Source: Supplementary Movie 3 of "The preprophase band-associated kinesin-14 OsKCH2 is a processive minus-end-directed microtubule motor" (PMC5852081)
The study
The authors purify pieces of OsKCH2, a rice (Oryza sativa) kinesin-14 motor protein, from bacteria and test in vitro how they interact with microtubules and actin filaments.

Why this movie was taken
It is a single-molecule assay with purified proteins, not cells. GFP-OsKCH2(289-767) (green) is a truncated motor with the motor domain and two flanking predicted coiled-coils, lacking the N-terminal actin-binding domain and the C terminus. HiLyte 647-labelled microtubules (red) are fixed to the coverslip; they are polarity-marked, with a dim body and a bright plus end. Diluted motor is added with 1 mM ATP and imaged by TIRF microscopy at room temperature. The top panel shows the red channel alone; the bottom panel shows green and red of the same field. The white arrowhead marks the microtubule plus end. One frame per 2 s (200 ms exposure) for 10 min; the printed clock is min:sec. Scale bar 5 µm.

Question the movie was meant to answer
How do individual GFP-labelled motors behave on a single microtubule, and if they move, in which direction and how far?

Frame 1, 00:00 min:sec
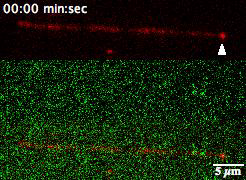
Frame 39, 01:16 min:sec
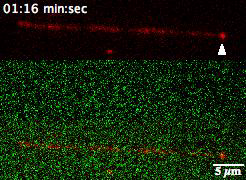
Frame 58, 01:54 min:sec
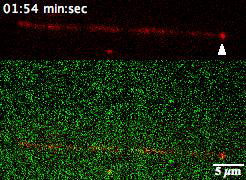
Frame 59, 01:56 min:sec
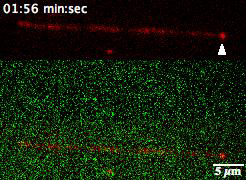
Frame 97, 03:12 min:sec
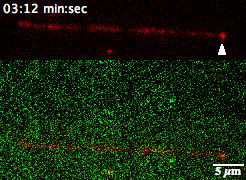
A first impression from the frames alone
Single spots of a truncated kinesin-14 walk processively toward the minus end without the actin-binding domain or C terminus. Seen: several GFP-OsKCH2(289-767) spots follow ordered paths away from the marked plus end (00:00-01:54, 01:58-03:00, 04:08-07:21, 07:11-10:00), and no tracked spot makes a sustained run toward it. Established: many kinesin-14s are non-processive as single dimers and need teams or partner proteins. Inference: the motor domain and its two flanking coiled-coils are enough for many steps per encounter, so the grip between steps probably comes from this region rather than from a second filament-binding domain. The movie cannot show whether a spot is one dimer or a small cluster.

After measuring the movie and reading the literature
Rice kinesin-14 spots walk to minus end
Individual glowing pieces of a rice motor protein walk for several micrometres along a microtubule toward its minus end, which is the headline result the source paper itself reports and plots from this very movie.

The first reader saw spots of a truncated rice kinesin-14 walking away from the marked plus end. That is correct, and it is the published main result.

What the movie cannot test comes first: it does not show how many motors are in a spot, nor why they hold on. Those parts rest on the paper's other experiments.

I rebuilt the kymograph along the microtubule in the green-only panel. It shows clean diagonal tracks heading to the minus end, while parallel lines beside the microtubule show none. An event finder without hand seeding found that 10 of 13 lasting events moved more than 0.65 µm to the minus end, none to the plus end, and three stayed put. Nine refined tracks cover 2.6 to 22.3 µm at 62 to 200 nm/s. The upper red panel is one still image repeated, so it says nothing about drift; an immobile green spot shows no drift of relevant size.

The behaviour repeats in Movie 4, with the same construct (15 of 16 events), and in Movie 5, an engineered tetramer (33 of 39). It is absent in the two nonprocessive controls opened: 0 of 6 events without CC2 and 0 of 3 for OsKCH1. Those counts are small, but the paper's own kymographs agree. My first score, based on straight lines, could not separate the controls, because static dwells also scored.

The interpretation holds with two refinements from the paper. CC1 makes the dimer. CC2 was predicted to be a coiled-coil but does not dimerize the motor; it raises microtubule affinity, and the authors suggest it is an ATP-independent microtubule-binding site. So the grip does come from this region, but part of it may be a second microtubule contact inside it. Removing four CC2 charges abolishes processivity, and moving CC2 into OsKCH1 creates it.

The paper addresses clustering with bleaching steps, sedimentation and a tetramer that runs 16.5 rather than 4.6 µm. A reviewer still pressed the point, and a minority of spots bleach in 3-4 steps. The 22.3 µm run is unusual for one movie but expected in hundreds of runs.

None of this is new. The finding is the paper's title, and this movie is the left kymograph of Fig. 2f. The nearest other motor I opened, yeast Kar3-Cik1, walks similarly far and fast to the minus end but needs a partner protein.

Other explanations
Small clusters explain some or all runs. For: the minority of 3-4-step spots, one very bright slow spot in Movie 4 (-10 nm/s for the whole movie), and a 22.3 µm run here against a 4.6 µm characteristic length. Against: exp(-22.3/4.6) is about 0.8% per run, unremarkable in 332 runs though about 7% for nine tracks in one movie; that spot is not brighter than its neighbours (199 against 157-360); tetramer runs are distinctly longer. As the sole cause about 4%; for individual spots it cannot be told.

Unrelated landings or noise joined into paths: off-microtubule and time-shuffled scores stay near 7 against 14.5; 0 of 4 off-microtubule events moved. Under 1%.

Drift: an immobile green spot moves no more than about 1.5 px without trend, and tracks differ in speed at the same time. Under 1%.

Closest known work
PMC5852081 (source, opened): identical finding from this movie, plus the oligomer and CC2 tests the reader asked for. Nothing is left as new.

PMC4338441 (Kar3-Cik1, opened): also processive and exclusively minus-directed on single microtubules, 77 ± 23 nm/s and 5.2 µm, very similar numbers, but as a heterodimer with a non-motor partner; larger teams run further at similar speed.

PMC5216134 (KlpA, opened): processive homodimer, but plus-directed, and truncating its tail makes it nonprocessive, the opposite outcome to this truncation.

PMC8298521 (moss GTRC/KCHb, opened): processive minus-directed movement in living cells, 463 ± 122 nm/s, not a purified truncation.

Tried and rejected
The straight-line score failed as a control test: Movies 7 and 9 score up to 13-14 because brief static dwells also score. It was replaced by net displacement per event, which separates them.

Red-channel drift came out exactly zero because the upper red panel is a repeated still, so I rejected that test and used an immobile green spot.

The small plus-directed excess (8.2 against 7.2) gave no plus-directed event and is probably spill-over from bright tracks (inference).

The 22.3 µm run as an anomaly was rejected: within the exponential tail. Splitting or merging of the last track (frames about 255-285) was considered; two neighbouring motors suffice at this resolution.

